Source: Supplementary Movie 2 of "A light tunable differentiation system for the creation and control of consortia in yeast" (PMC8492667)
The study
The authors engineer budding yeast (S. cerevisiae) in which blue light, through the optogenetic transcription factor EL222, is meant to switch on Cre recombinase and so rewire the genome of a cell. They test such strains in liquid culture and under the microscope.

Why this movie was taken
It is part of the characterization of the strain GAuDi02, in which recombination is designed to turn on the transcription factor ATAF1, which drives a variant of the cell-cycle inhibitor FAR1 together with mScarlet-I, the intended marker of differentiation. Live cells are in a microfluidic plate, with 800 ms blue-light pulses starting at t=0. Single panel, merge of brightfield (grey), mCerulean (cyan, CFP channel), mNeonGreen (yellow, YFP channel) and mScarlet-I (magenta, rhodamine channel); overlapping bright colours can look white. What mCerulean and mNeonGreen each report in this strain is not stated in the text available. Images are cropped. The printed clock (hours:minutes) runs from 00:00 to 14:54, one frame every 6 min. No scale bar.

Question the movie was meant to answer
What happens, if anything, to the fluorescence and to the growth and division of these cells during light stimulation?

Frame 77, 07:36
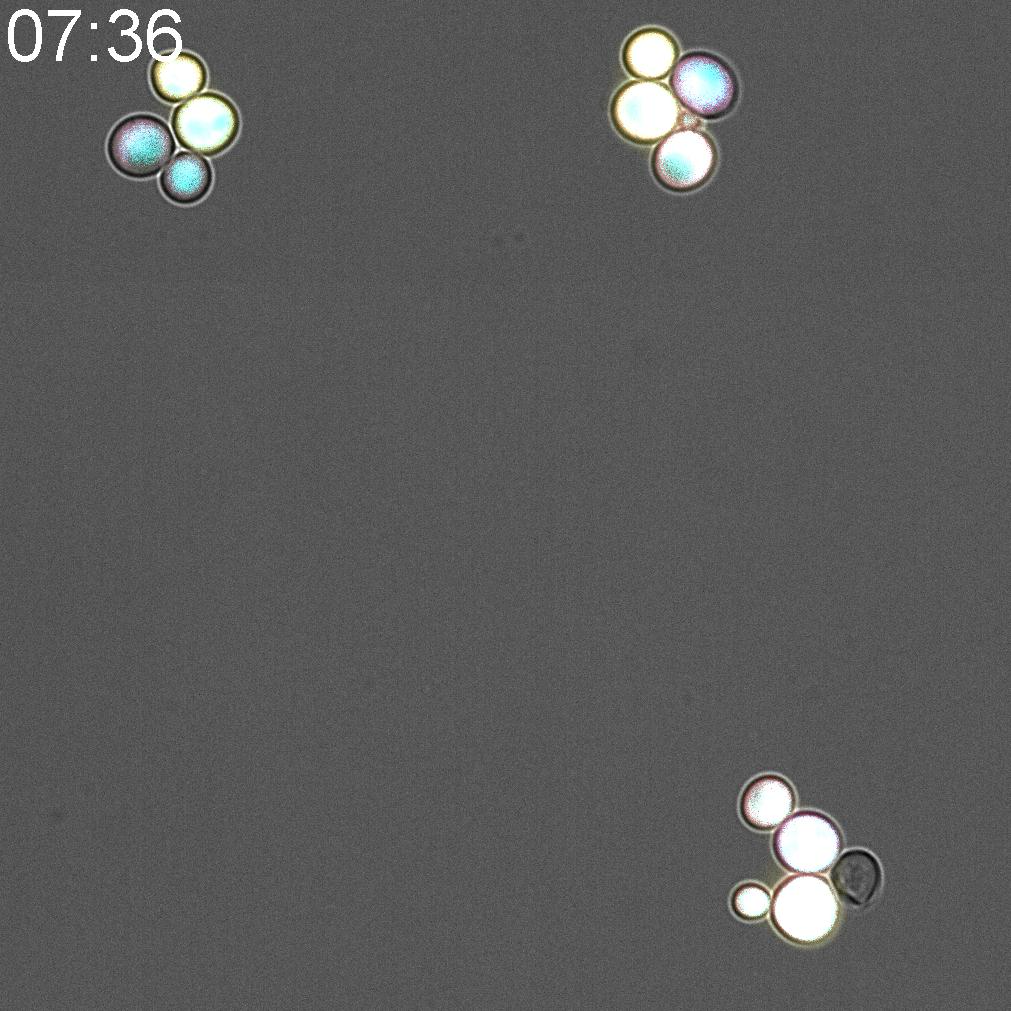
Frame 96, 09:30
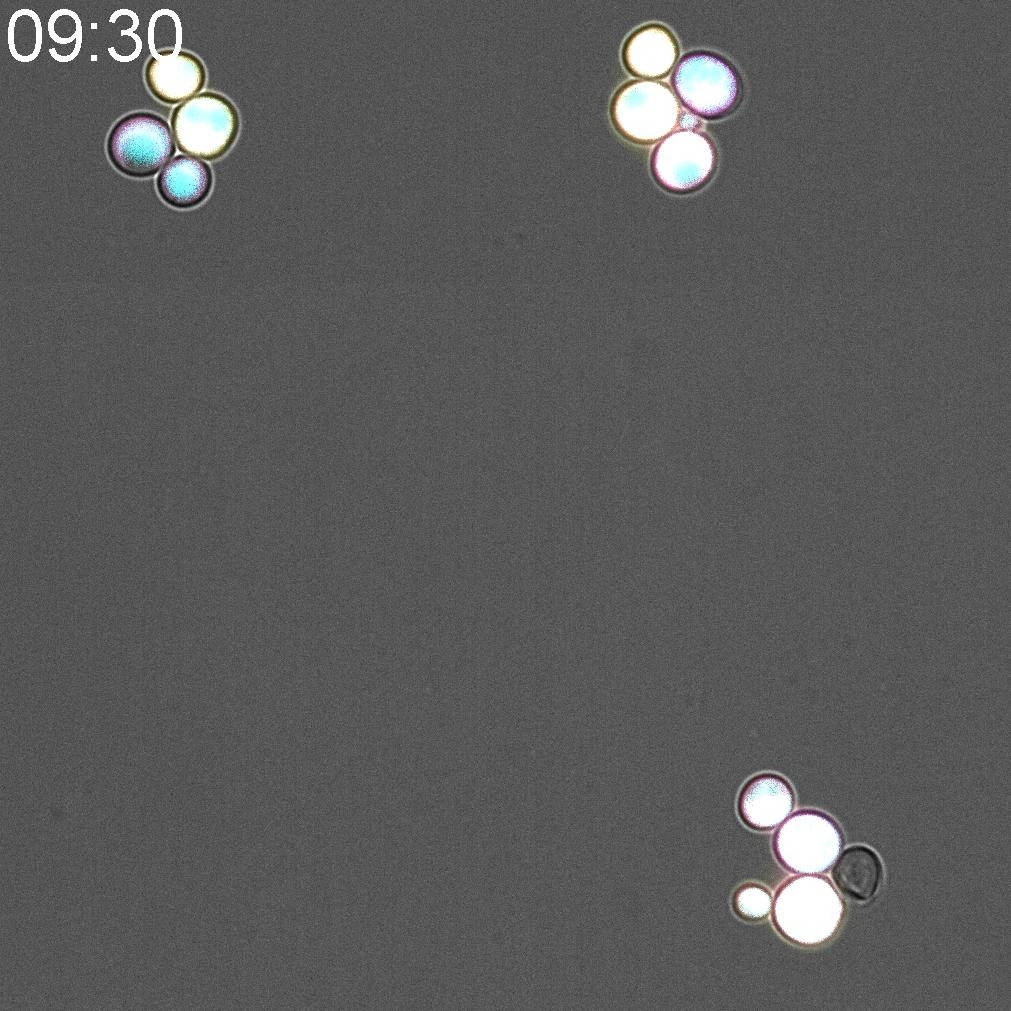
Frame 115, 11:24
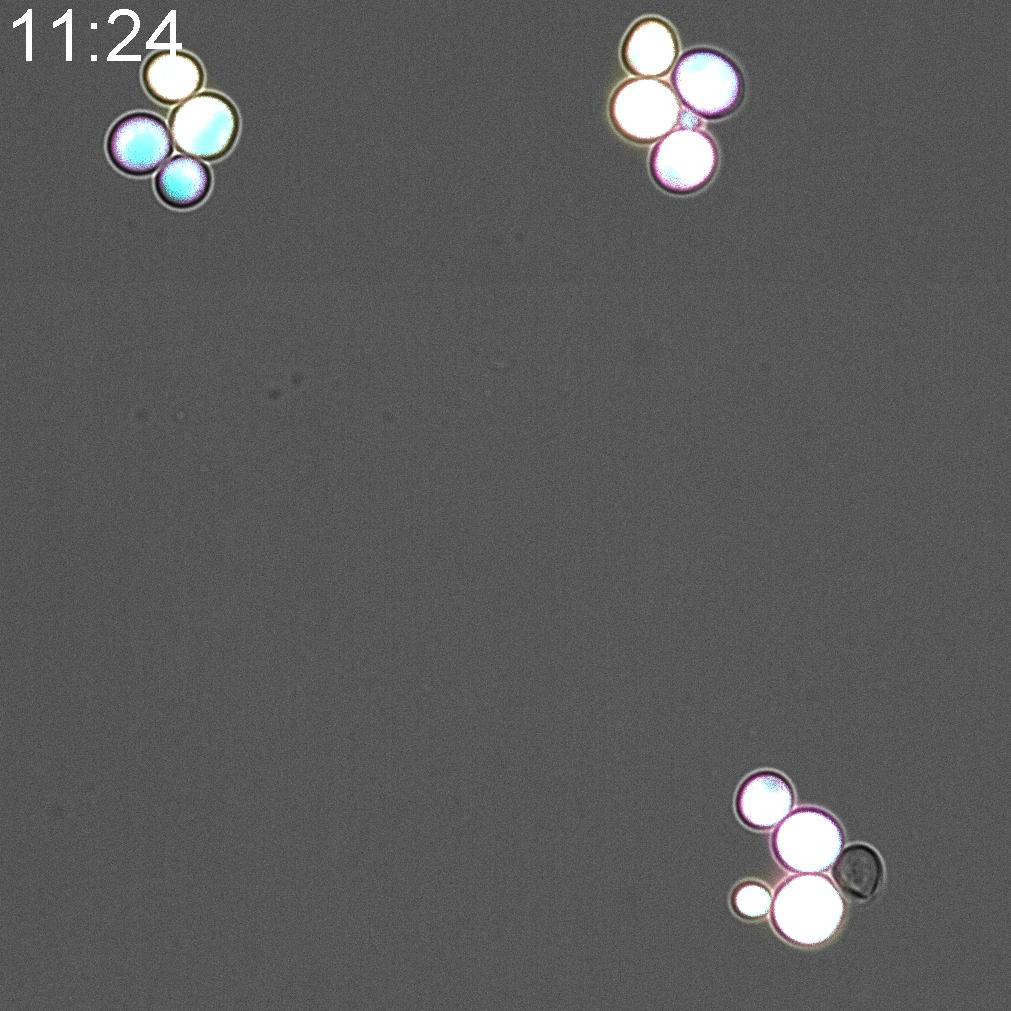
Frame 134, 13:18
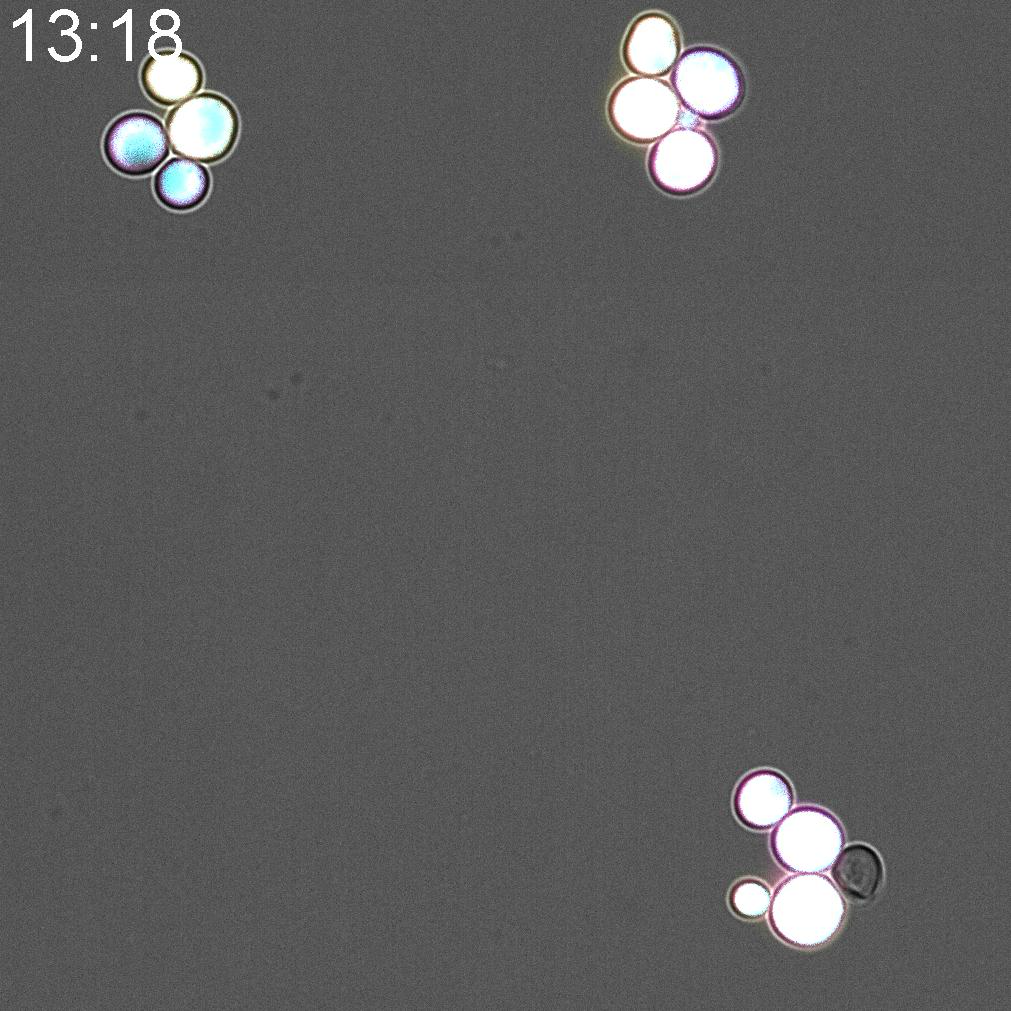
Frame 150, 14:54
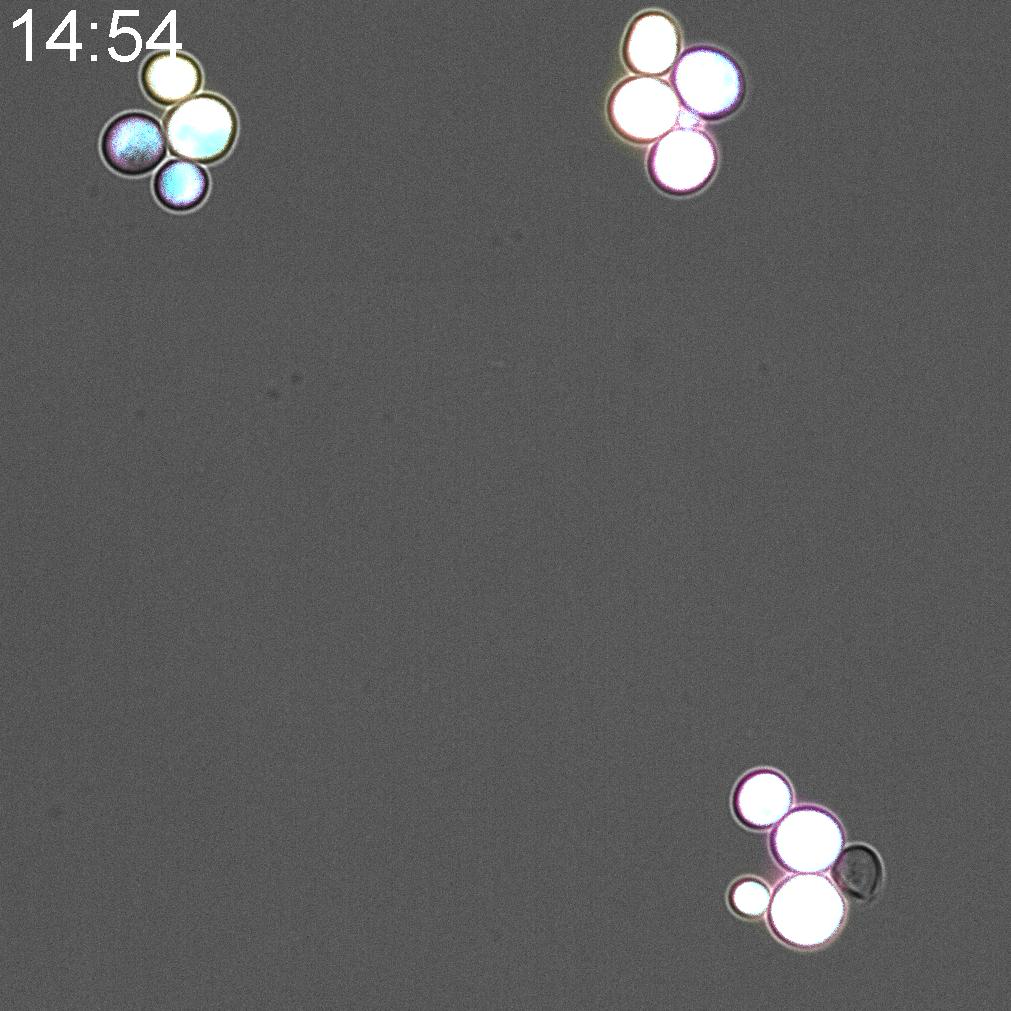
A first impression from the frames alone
An arrested cell becomes egg-shaped without forming a bud neck. After hours without a bud, this round cell extends from about 09:48 toward free space, keeps the shape for five hours and never shows a neck (seen in frames). Native Far1 both blocks Start and, with Cdc24, helps place polarity in pheromone-treated cells (established). If the variant keeps polarity function, or if low Cdk activity alone leaves Cdc42 active, a shmoo-like bulge could form without pheromone (inference). Only one of about a dozen living cells does this, so a late change, a hidden bud or a slow tilt remains possible.

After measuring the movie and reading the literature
One undivided yeast cell slowly becomes egg-shaped
In a yeast strain built to make a cell-division blocker, one of 11 measured cells lengthens mostly towards its free end after about nine hours without a bud, with no bud neck visible in the image plane; the cause is untested and a bulge or bud hidden above or below that plane is not excluded.

What could not be tested comes first. The movie has no depth, no marker of growth sites, septins or nuclei, and no equally long arrested strain lacking the Far1 variant. It can show a shape change, not its cause.

Yeast normally grow out through a narrow neck to make a bud. When division is blocked before that, a cell usually swells, unless pheromone directs growth to one side. Here a light-switched Far1 variant should block division. Did a blocked cell grow to one side anyway?

One of 11 usable cells did so clearly. The top cell of the upper-right cluster is round at frame 90 (aspect ratio 1.01). From frames 92-100 it lengthens towards its free end, and by frame 149 it is 18% longer and 6% wider (1.13). A similar-sized cell in the lower cluster, traced the same way, stays at 1.01, so scaling and general focus are not the cause. No constriction appears in the visible outline. Contrary to the first description, it keeps lengthening until about frame 140.

Several measurements weaken the reading. Two other cells end about as elongated, though they were elongated earlier; only the rise is unusual. Two more, L_right and mid, show smaller late rises. The target's right and upper-right edge loses its dark ring, clearly from frame 115, when about half of the elongation is still to come. No second outline is visible, but a bulge or bud out of the plane, or a tilt, remains possible. The early egg shape is a judgement by eye: the width profile is nearly symmetric at frame 105 and clearly unequal only by 130.

My preferred explanation, at 0.4, is broad one-sided growth in a non-dividing cell that does not assemble a neck. The nearest paper I opened shows poorly formed buds with no defined neck when G1 cyclins are low and a septin is missing. Another shows that a short-lived Cdc42 patch can form before Start. Against it, cells without Cln2 lost visible actin polarity, and a cdc28 arrest paper names polarisation as what pheromone adds. The strain carries a Far1-mCerulean fusion and cyan signal rises in this cell, but a role for Far1 in the shape is untested (0.08).

The source paper reports complete arrest for 15 h, and I found no statement on shape; Figure 4 has no cell images. What remains new is one cell, of a known general kind. A z-stack with septin and Cdc42-GTP markers, over many fields and beside a Cln-depleted strain without the variant, would decide it.

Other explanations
1. Bud or bulge partly out of plane, overlapping the cell: 0.25. For: right and upper-right ring fades from about frame 115, perhaps slightly by 100 on the right. Against: elongation begins while the upper-right ring is unchanged (-42 to -41); no second contour or neck in zooms.
2. Slow tilt of an ellipsoidal or egg-shaped cell: 0.15. For: length changes far more than width; one flank leaves focus; width asymmetry is weak at frame 105. Against: width and area also grow; the outline looks pointed at one end at frames 92-110 (by eye).
3. Mechanical shaping by neighbours or chamber ceiling: 0.12. For: the right neighbour touches the flank and grows 3785 to 4309 px2 (frames 85-149); L_right, the next most elongating cell, is also pressed. Against: the left side and top are free; B_up and B_big touch neighbours without elongating.
4. General deterioration after long arrest: 0.08. For: PMC13721752 states that arrest over 6 h has adverse effects on morphology and cells eventually die. Against: the target keeps growing.
5. Imaging or tracing artefact alone: below 0.03. Visible by eye; absent in B_top.
These are kept apart from the favoured reading (0.4); sums are approximate.

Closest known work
Nearest opened: PMC2291192 (passages). After Cln2 shut-off in shs1 cln1 cells, some arrest large and unbudded and others form small poorly formed buds without a defined neck. Same: growth lacking a proper neck at low Cln. Differs: septin mutant, no Far1. Left as new: one cell elongating without a visible neck in a strain expressing a Far1 variant without added pheromone.
PMC13721752 (passages): EL222-driven Cln2; arrest over 6 h harms morphology; shape not given in the passages read; no Far1.
PMC5536948 (passages): local Cdc24 recruitment before Start makes a metastable Cdc42 pool; a possible route only.
PMC8177710 (one passage): cells lacking Cln2 lose polarised actin after alpha-factor release; speaks against.
PMC10130656 (passages): cdc28-13 arrest enlarges cells; polarisation named as the feature added by pheromone; speaks against routine elongation.
PMC13434654 (passages): polarity-cyclin feedback, not a Far1 arrest.
PMC8492667 (source, passages).
Not opened: Henchoz 1997, Butty 1998, Moffat and Andrews 2004 (seen as references). From memory, untested: cdc28 Start mutants can form shmoo-like shapes.

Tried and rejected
First tracing had wrong seeds for several cells and jumped outlines; re-seeded and checked on overlays. L_bot slipped at frames 95-110 and is not used. Interiors saturate from about frames 65-85, so Far1M level could not be compared between cells. Movie 1 was rejected as a frequency control. A fixed-axis width profile was tried as a test of egg shape; it gave weak asymmetry at frame 105 and clear asymmetry only at 130 and later, so it does not reject tilt. Nine title-and-abstract searches found no paper on cell shape after a Far1 variant without pheromone; the absence is weak evidence.

